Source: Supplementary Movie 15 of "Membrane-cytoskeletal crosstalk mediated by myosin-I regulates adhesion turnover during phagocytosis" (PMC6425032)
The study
The authors compare primary bone marrow-derived mouse macrophages from wild-type mice and from mice lacking myosin 1e and myosin 1f, and ask what these two motors, which can bind both actin and membrane, do during uptake of antibody-coated targets.

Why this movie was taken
It is the wild-type example; a companion movie shows the double knockout. The cell is doing "frustrated phagocytosis": spreading on flat, IgG-coated glass that it cannot engulf. It expresses EGFP-actin and its plasma membrane (PM) is stained with FM 4-64. Top left: DIC. Top right: PM by TIRF. Bottom left: actin by TIRF. Both grey TIRF panels are inverted (darker means more signal). Bottom right: merge, PM magenta, actin green. TIRF excites only a thin layer next to the glass, so signal depends on closeness to the glass as well as on amount. Clock in min:s, 00:00 to 02:50; 35 frames, about 5 s apart. The scale bar's length is not given in the text available.

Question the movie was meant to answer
How are the membrane signal near the glass and the actin arranged relative to each other, and does this change over time?

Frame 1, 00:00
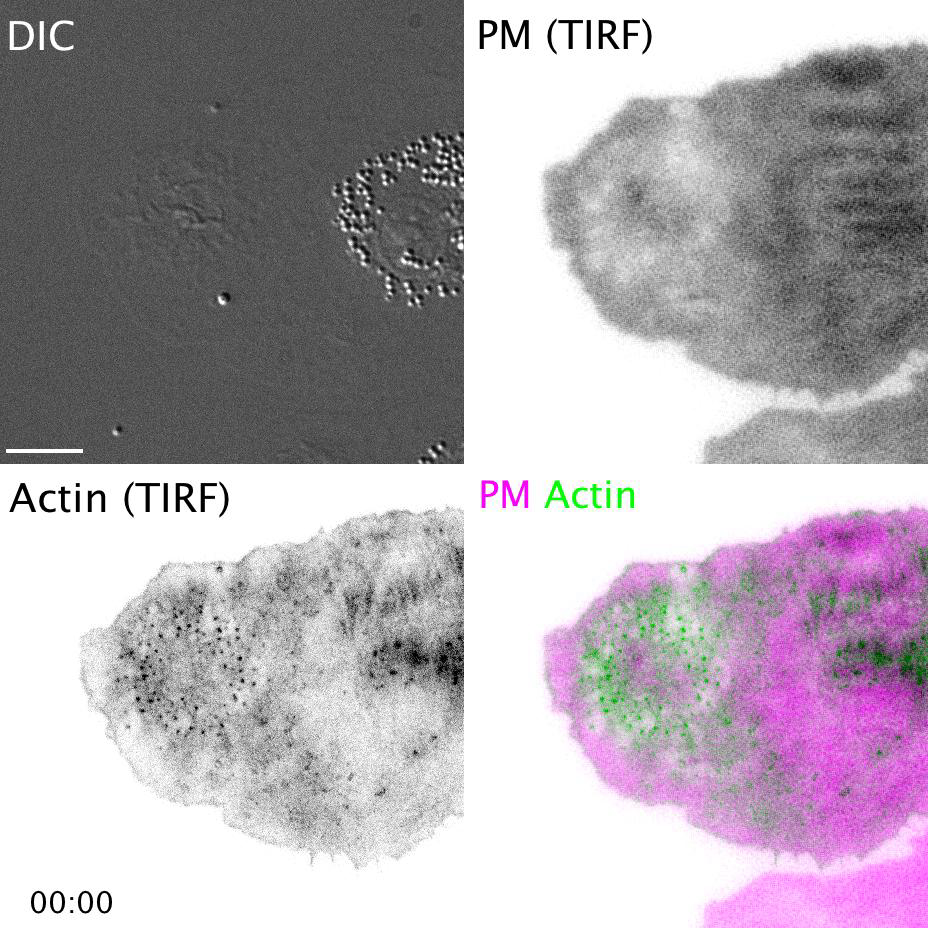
This is a macrophage trying to engulf a surface too large to swallow. Its Fc receptors bind the IgG on the glass and, as known from other work, signal through Syk, PI3-kinase and Rho GTPases to build branched actin, which pushes the membrane outward while new membrane is added. Myosins 1e and 1f can link that actin to the membrane, so the experiment asks how the two layers are coordinated. This wild-type cell provides the reference.

The cell is already widely spread. Its thick body, packed with refractile granules around what is probably the nucleus, sits beyond a thin lamella almost invisible in DIC. Within this lamella, EGFP-actin is concentrated in dozens of discrete puncta forming a rough ring with a sparser middle, which resembles a podosome rosette, a kind of adhesion macrophages build on IgG. FM 4-64 is weaker across the ring but stronger at its centre and in the actin-poor margin outside it. The membrane around the puncta may therefore be lifted from the glass, or there may be less of it there; TIRF alone cannot distinguish these. A second, denser actin patch lies beneath the cell body. Whether the ring is growing, shrinking or stable cannot be told from one frame.

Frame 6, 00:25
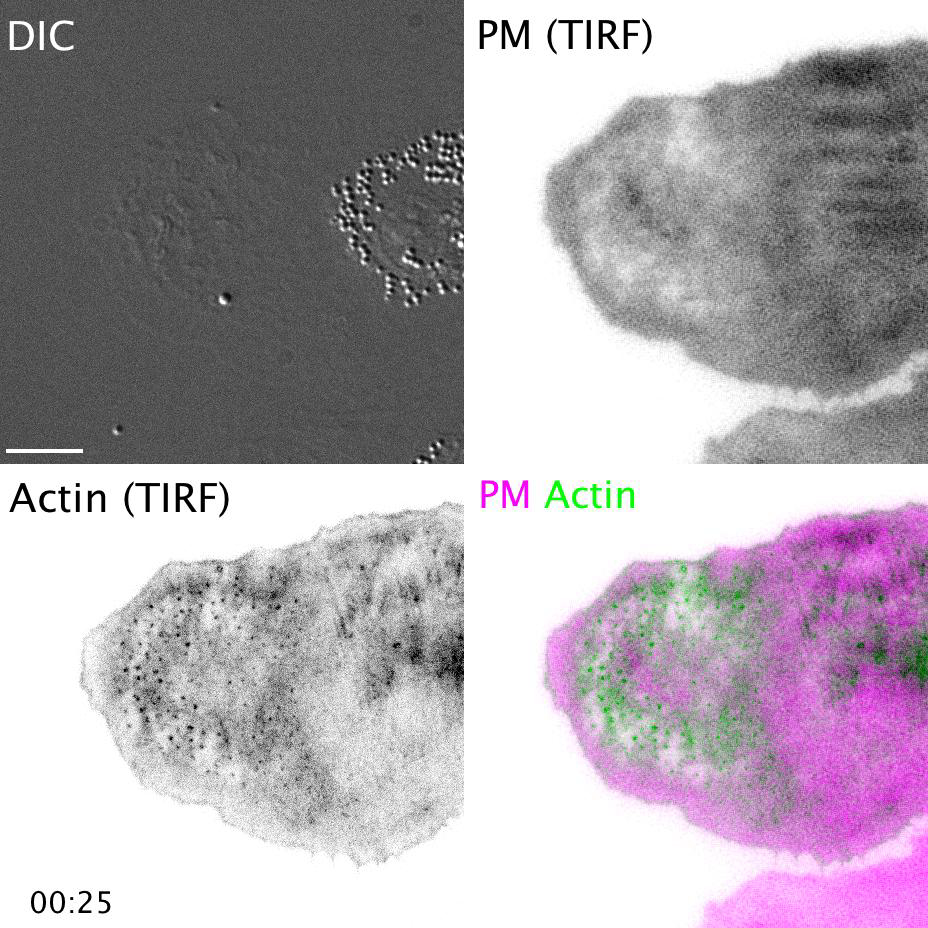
The podosome-like ring is expanding, which settles the question left open at 00:00. Over 25 s puncta become more frequent toward both flanks of the lamella and the middle becomes sparser. The arc nearest the leading margin barely advances, while the arc facing the cell body loses most of its bright puncta and becomes a more diffuse actin band further back. In rosettes of other cells, rings widen because new podosomes assemble at the outer rim while inner ones disassemble, rather than by podosomes crawling. The same happens here: the puncta that persist stay where they formed, so the ring widens by turnover.

The membrane pattern changes with the actin. FM 4-64 recovers where puncta disappear, so the central membrane-rich patch enlarges toward the cell body, and it weakens further on the flanks that gain puncta. Behind the tip the weak zone stays put. In the vacated rear arc, diffuse EGFP-actin hardly changes while the membrane signal starts to recover, so FM 4-64 follows the podosome-like puncta rather than total actin. They may control membrane closeness or amount there, with recovery over tens of seconds. Low folds in the lamella also rearrange in DIC, so its surface is probably being remodelled too. The cell margin does not advance, so ring expansion is not simply cell spreading.

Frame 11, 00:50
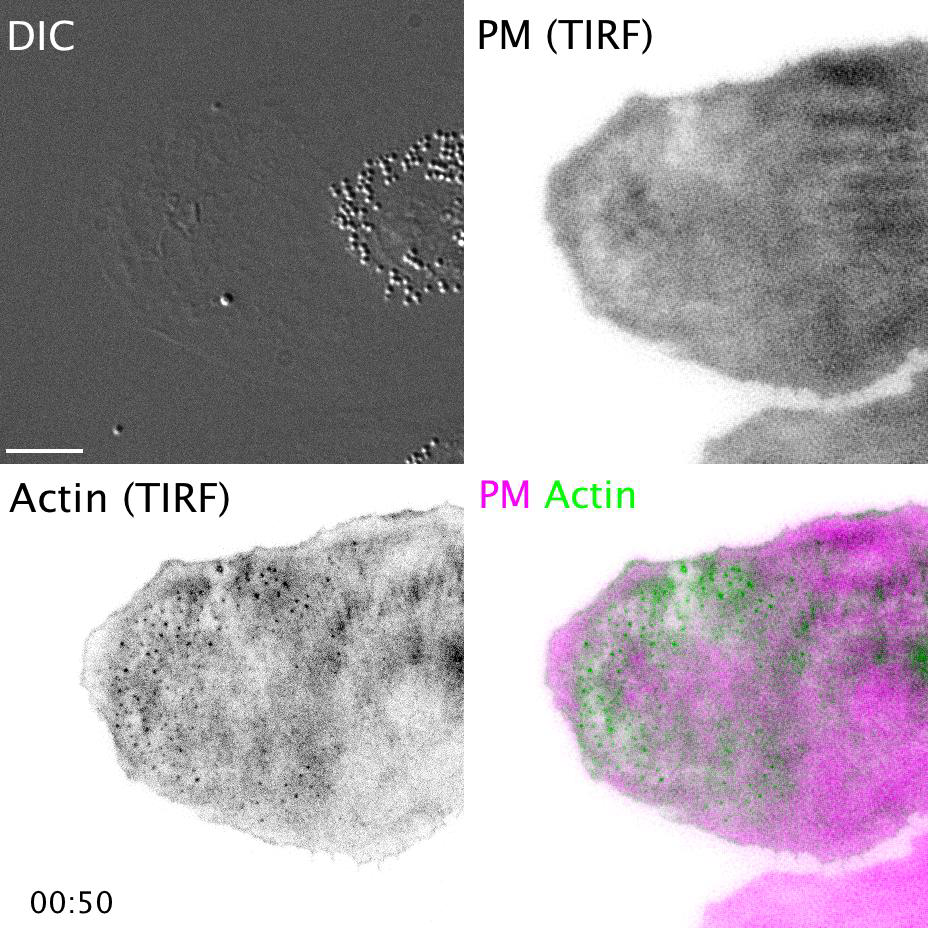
The rosette keeps widening, but its arcs thin out and it becomes less ring-like. Its puncta now lie closer to the lower flank, narrowing the actin-poor margin there. The diffuse band facing the cell body travels back toward it as an actin wave, at about one scale-bar length per minute, with scattered puncta in it. Macrophages on IgG glass are known to make such expanding actin waves [PMC12111861]. The cell edge was still until about 00:45, so adhesion turnover rather than protrusion drove the widening. From then the lower flank begins to creep outward, just as diffuse EGFP-actin builds up behind that margin, so actin arrival probably drives this local advance. In DIC, curved ridges lie further out, roughly concentric with the rosette and close to the lower margin, suggesting that the cell surface deforms with the spreading actin.

FM 4-64 recovers across much of the vacated lower region, so the central patch blends into its surroundings. Sparse puncta toward the cell body sit in nearly normal membrane signal, so puncta alone do not produce strong depletion. The upper pale patch instead persists around a few lasting puncta, and diffuse EGFP-actin is also low between them. Loss of both signals favours lifting of the ventral surface there. However, a small immobile particle lies at the outer end of this patch in DIC, so the particle rather than the podosomes may be holding the membrane off the glass.

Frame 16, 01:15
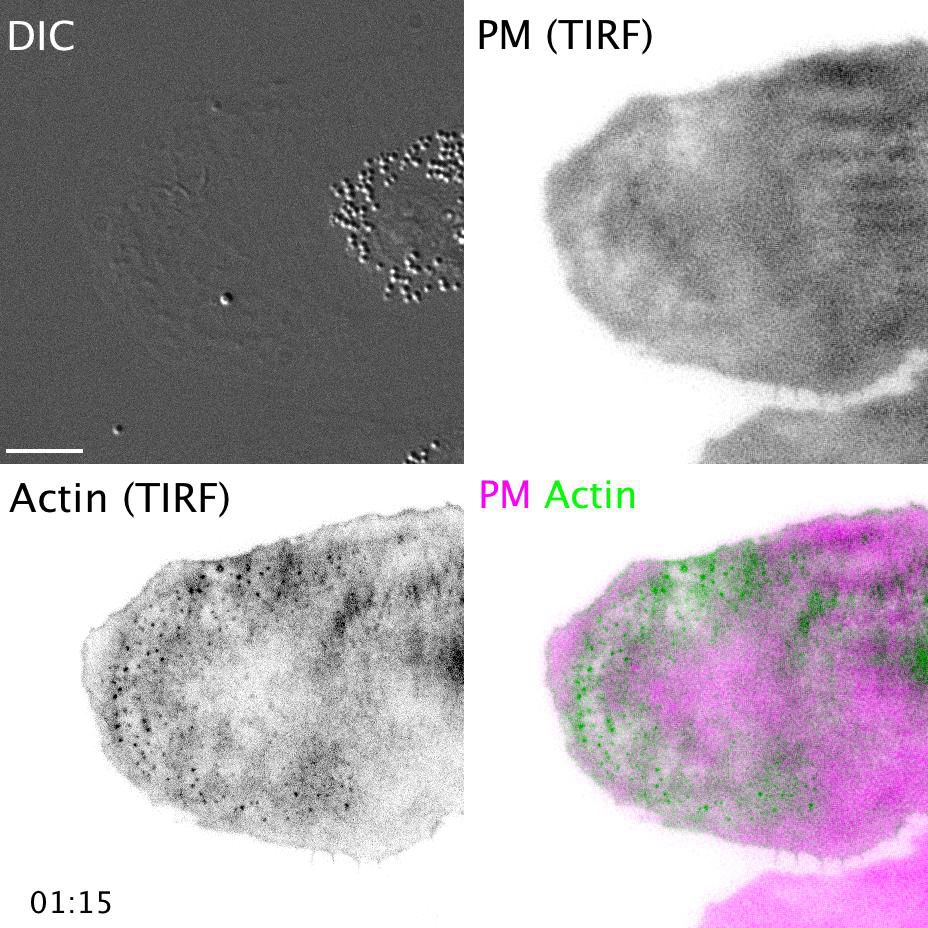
The rosette opens into a hollow ring as actin is lost from its middle, probably because filaments there disassemble faster than they are rebuilt. Diffuse EGFP-actin in the centre falls by roughly half while FM 4-64 remains strong, so the membrane has stayed near the glass and lifting cannot explain this loss. The travelling band facing the cell body slows and fades, leaving this hollow behind it. Puncta persist in a narrow arc behind the tip and gather along both flanks. On the side facing the cell body, a dense actin patch condenses by about 01:05 to 01:10, then weakens somewhat.

The lower flank keeps advancing, by up to about a fifth of a scale-bar length, which fills a notch in its outline. Diffuse EGFP-actin and puncta now lie close behind that margin. The tip, whose rim stays actin-poor, does not move. Spreading is therefore local, and the margin that moves is the one the expanding actin has reached, which probably means that this actin pushes it.

The pale membrane zone still follows the arc at the tip. The upper pale patch softens slightly as some diffuse actin returns, which fits the ventral surface partly settling back. The small FM 4-64-rich spot dims but keeps its place. Short folds are still visible beside it in DIC, so folded membrane alone does not explain the spot.

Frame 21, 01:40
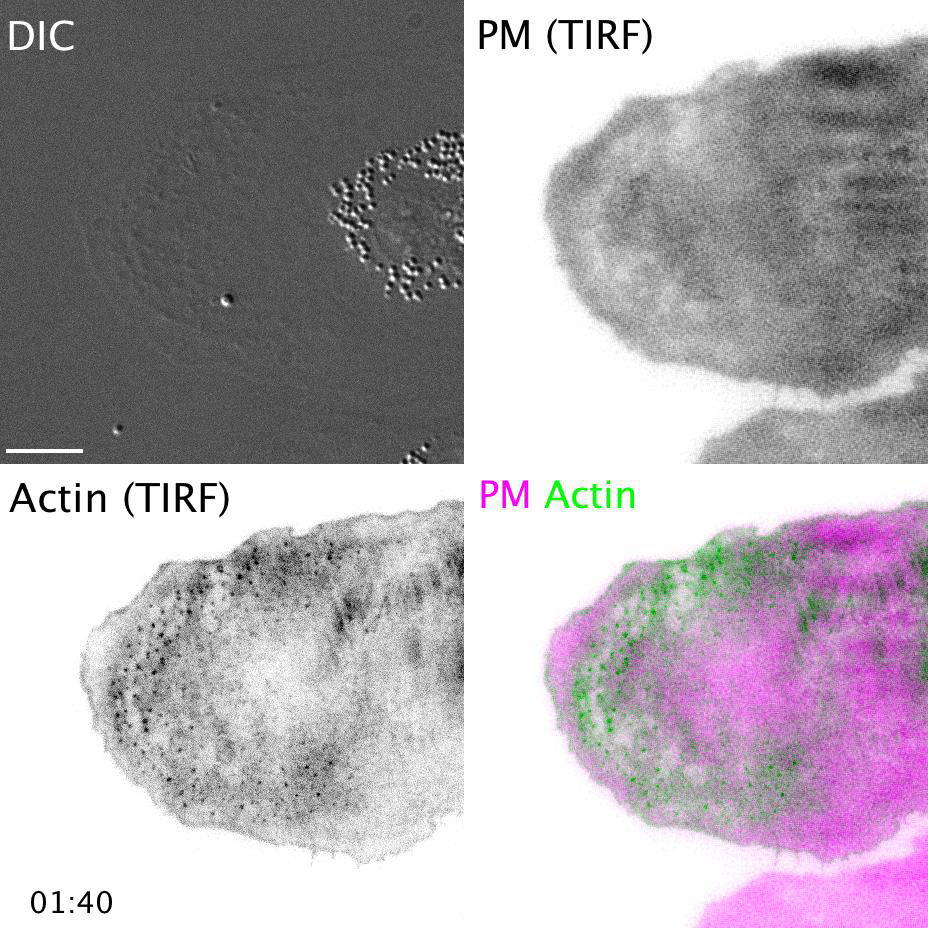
The rosette is now reorganising more than expanding: its podosome-like puncta close the gap between the tip and the upper flank. The new puncta form a nearly continuous crescent several rows deep, while the bright rows at the tip hold their place. Because puncta that persist do not drift, new assembly between existing groups explains this better than migration of old puncta. Diffuse actin fills in behind the crescent, and the actin-poor centre lies closer to the cell body.

FM 4-64 follows this change. Its weak zone becomes a band along the crescent, bordered at the tip by stronger membrane signal in the outer rim and inside the arc. That strengthens the spatial link between dense puncta and reduced membrane closeness or amount, without showing which comes first. On the upper flank the margin starts to bulge from about 01:20 and is plainly raised by 01:40. EGFP-actin had been building up just behind that margin for about half a minute, so a local protrusion is probably being pushed out by actin already there. The lower flank, which had been advancing, comes to rest by about 01:30.

The dense actin patch facing the cell body stays strong until about 01:35 and then begins to fade.

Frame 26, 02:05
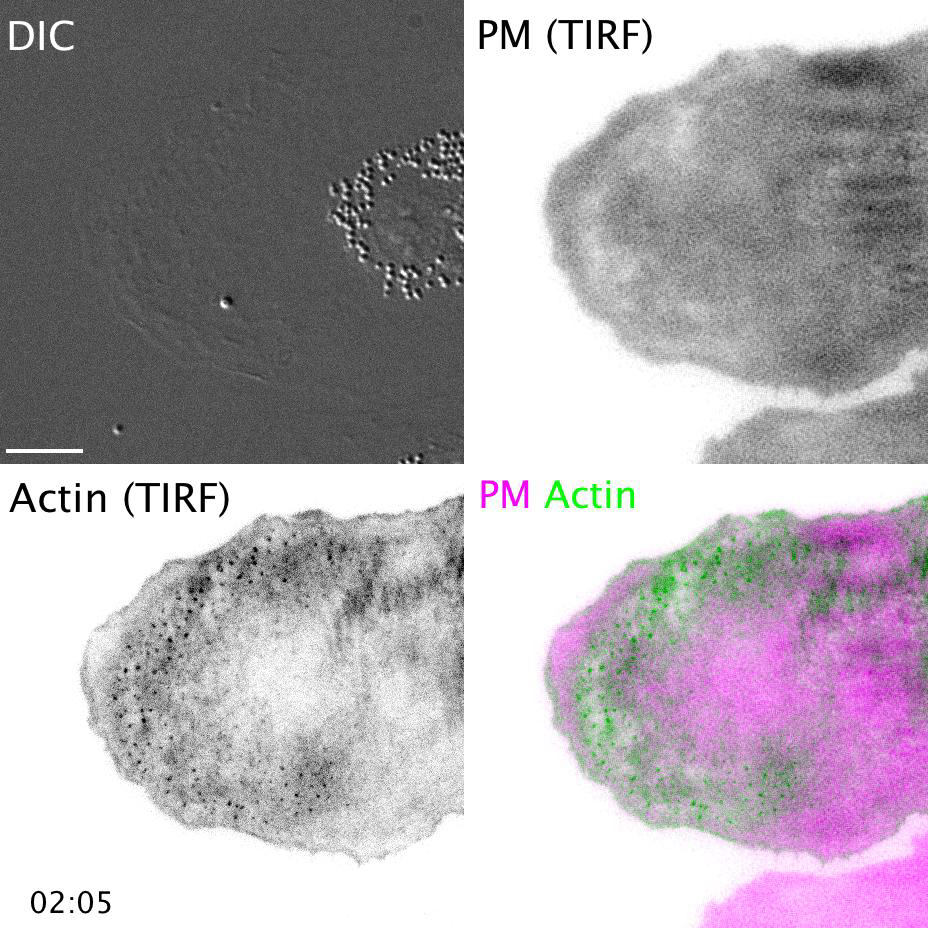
The rosette is widening again, mainly along its flanks, while its actin-poor core grows. Diffuse EGFP-actin fades behind the tip and toward the lower flank, and the remaining podosome-like puncta there lie in a band closer to the margin. This fits outward-biased assembly with inner disassembly, and puncta that last through the interval hold nearly the same place.

On the upper flank, the bulge broadens into a real protrusion, most clearly between 01:45 and 01:55, and is kept. In all, this margin has moved out by about a third of a scale-bar length. Dense EGFP-actin and a few puncta already lay just behind it before it moved, so here actin arrived first and the membrane followed; further puncta then appear in the new area. From about 01:50 the shoulder between this protrusion and the tip also advances, again beside dense actin. The tip, with an actin-poor rim, stays put, so any link between rosette and protrusion is local.

FM 4-64 becomes more even across the vacated interior, and its weak zone narrows to the tip crescent, a fading upper patch and the newly protruded margin. The upper patch still contains rather little diffuse actin, although dense actin condenses beside it. In DIC, a long ridge runs near the lower flank, where curved ridges had already gathered earlier. The dense actin facing the cell body persists, though weaker on the upper side.

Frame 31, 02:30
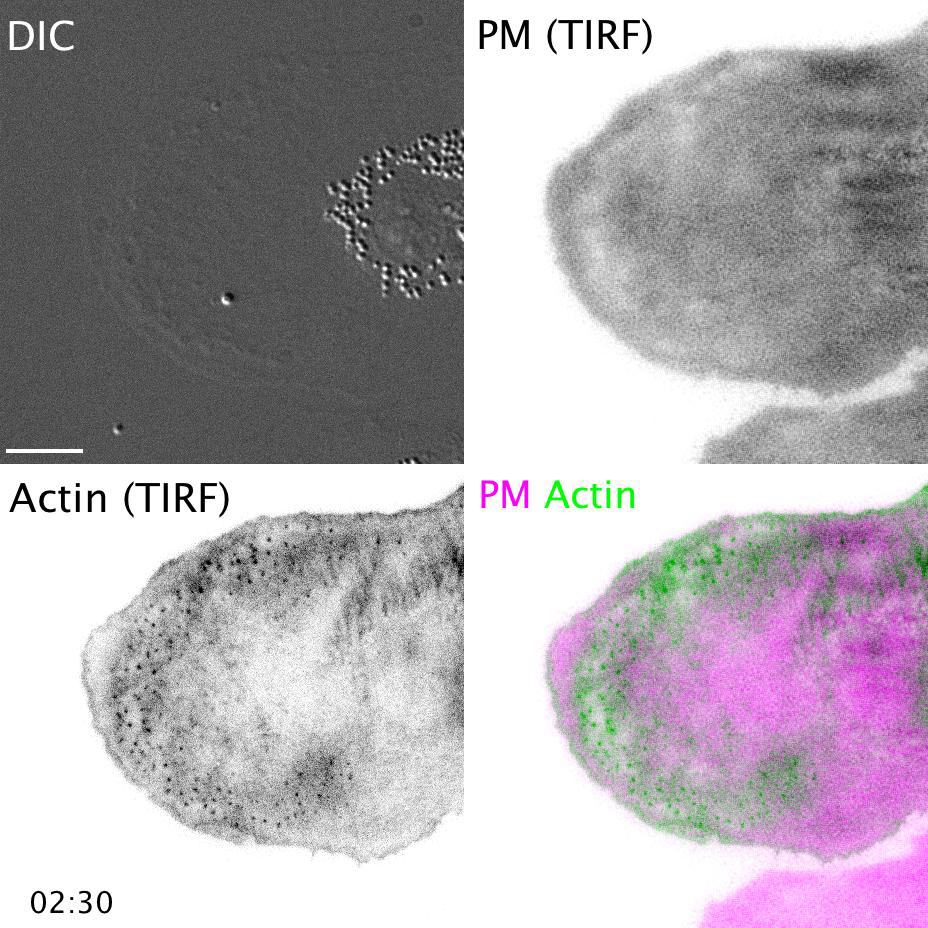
The rosette forms a horseshoe, as podosome-like puncta now link the tip crescent along the lower flank to a dense actin patch on the side facing the cell body. This arc sharpens as scattered puncta inside it fade and the actin-poor core widens, which again fits assembly at the rim with loss inside. Some puncta at the tip and upper flank stay nearly in place, so turnover is uneven. The upper dense patch facing the cell body thins into streaks.

The lamella spreads again at two places while the tip holds. The shoulder between the tip and the upper flank keeps moving out, and from about 02:15 the lower flank starts a second advance, so the outline becomes smoother. Diffuse EGFP-actin gathers at that lower margin outside the puncta by 02:25, as the edge moves, probably a branched network driving the advance.

FM 4-64 stays weak along the tip crescent, but the upper pale patch softens while puncta remain nearby, so puncta and weak membrane signal are not tightly matched. In DIC, fragmented ridges become a smoother arc following the rosette's lower outer side, suggesting that surface shape and actin reorganise together.

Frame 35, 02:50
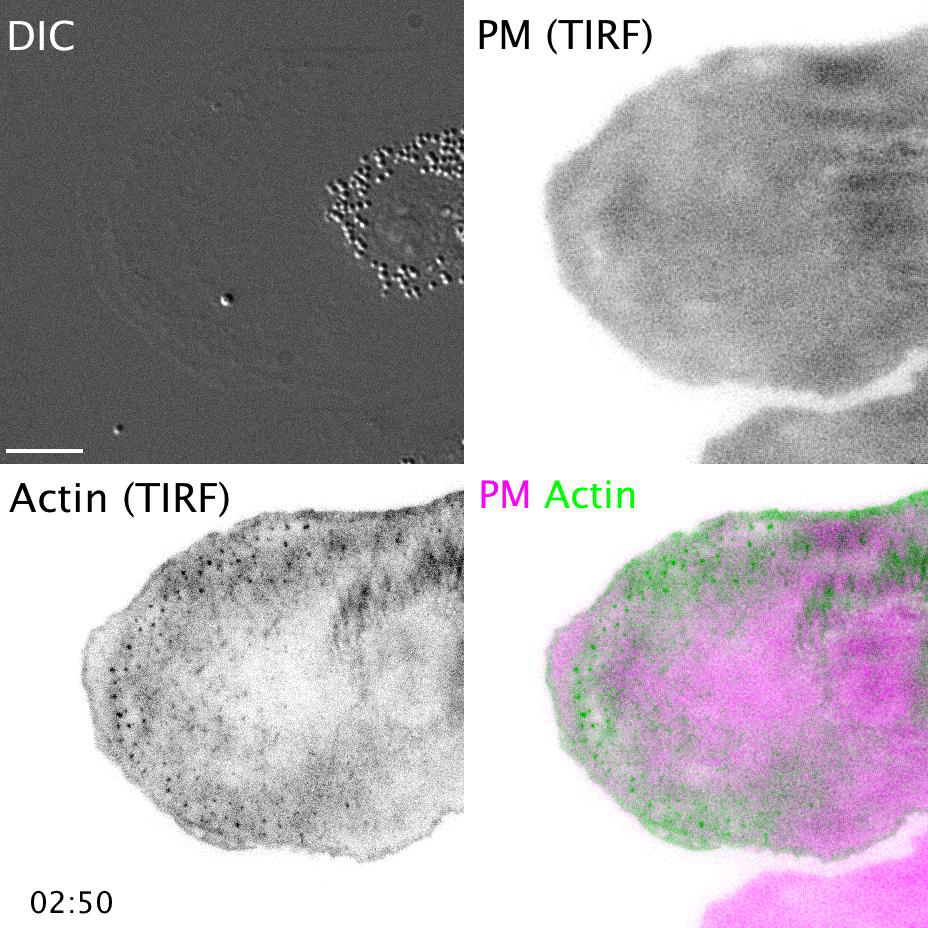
The rosette is reaching the edge of the lamella and thinning as its inner podosome-like puncta disappear faster than they are replaced. At the tip, a belt several puncta deep shrinks to one or two rows near the margin. Because the outer row keeps its place, selective inner disassembly explains this better than migration. On the upper flank the dense cluster disperses and puncta appear closer to the edge. The lower dense patch fades by 02:50, so the horseshoe was only transient. The streaked actin facing the cell body strengthens again, so actin loss is local and not simply bleaching. The lower flank continues its second advance, with diffuse EGFP-actin and puncta close behind the margin, while the tip still does not move.

FM 4-64 evens out as the belt thins: its weak zone narrows to a strip along the remaining tip puncta, and the upper pale patch nearly disappears. The dye signal fades slowly over the whole cell, so only such local differences are informative. Across the movie, reduced membrane signal follows dense puncta outward on the flanks and recovers where they are lost, while at the tip it stays where puncta persist. Lifting or local membrane loss could explain this, and the role of myosin 1e/1f needs the knockout comparison.

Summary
This wild-type macrophage tries to engulf IgG-coated glass that it cannot enclose. As known from other work, Fc receptor signalling drives branched actin assembly, and macrophages on IgG build podosomes, which the EGFP-actin puncta here resemble. At 00:00 dozens of puncta form a rough rosette within an already spread lamella. By 00:50 the rosette is wider and sparser inside, and its rear arc has become a diffuse actin band travelling toward the cell body at about one scale-bar length per minute. Between 00:45 and 01:30 diffuse actin is lost from the middle, and by 01:40 puncta form a crescent behind the tip. By 02:05 the hollow core is larger and puncta lie nearer both flanks. By 02:50 the tip belt has shrunk to one or two rows, and the typical distance of puncta from the margin has halved. Persisting puncta do not drift, and new ones appear further out than old ones vanish, so the rosette expands by outer assembly with inner disassembly. The tip never advances. The lower flank does so from about 00:45 to 01:30 and again from 02:15, the upper flank from about 01:20 to 02:00, and the shoulder between upper flank and tip from 01:50. FM 4-64 is weaker around dense puncta and recovers over tens of seconds where they are lost.

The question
Largely answered for the pattern, not for its cause. FM 4-64 is weak across the puncta-rich ring at 00:00, along the tip crescent at 01:40 and 02:05, and in a narrow strip beside the remaining tip puncta at 02:50. Where puncta are lost membrane signal rises, and where they accumulate it falls, most clearly in the first 50 s. Diffuse actin matters less: FM 4-64 recovers in the vacated rear arc while diffuse actin there is little changed, and it stays strong in the core as actin disappears. The weak zone moves outward on the lower flank but stays fixed at the tip. It is a zone around groups of puncta, with almost no extra dip at each one, and sparse puncta at 00:50 lie in near-normal signal. Two features should be left out: the upper pale patch adjoins an immobile particle, and the parallel bands beneath the cell body are probably TIRF illumination fringes, which are known to arise in this method [PMC4550233]. They stay fixed while the granular body drifts, and run in the same direction under another cell in the knockout movie. TIRF cannot separate lifted from missing membrane, the order of actin and membrane changes is unresolved, and this movie does not test myosin 1e/1f.

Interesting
1. The rear arc loses its puncta and travels on as a diffuse actin band, while the front arc keeps fixed puncta beside a stationary tip. One rosette may therefore contain both a free actin wave and an anchored adhesive arc. I am fairly sure of the two behaviours, not of the reason. Imaging talin or vinculin with an Arp2/3 marker could show whether adhesion stops the wave.

2. Curved DIC ridges shift outward early, from short central folds at 00:00 to arcs near the lower margin by 00:50 to 01:05, where they remain. Actin assembly may deform the cell surface, or surface tension may guide where podosomes form. I am moderately sure of the association, not its cause. Membrane tension sensors, hypotonic shock and Arp2/3 inhibition would test this.

3. The margin advances where actin has reached it. On the upper flank EGFP-actin rises behind the edge about half a minute before the edge moves, and on the lower flank at nearly the same time, while the tip keeps an actin-poor rim and does not move. Rosette expansion may therefore feed protrusion rather than follow it. I have moderate confidence, from a few sites in one cell. Local Rac photoactivation or Arp2/3 inhibition could test the order.

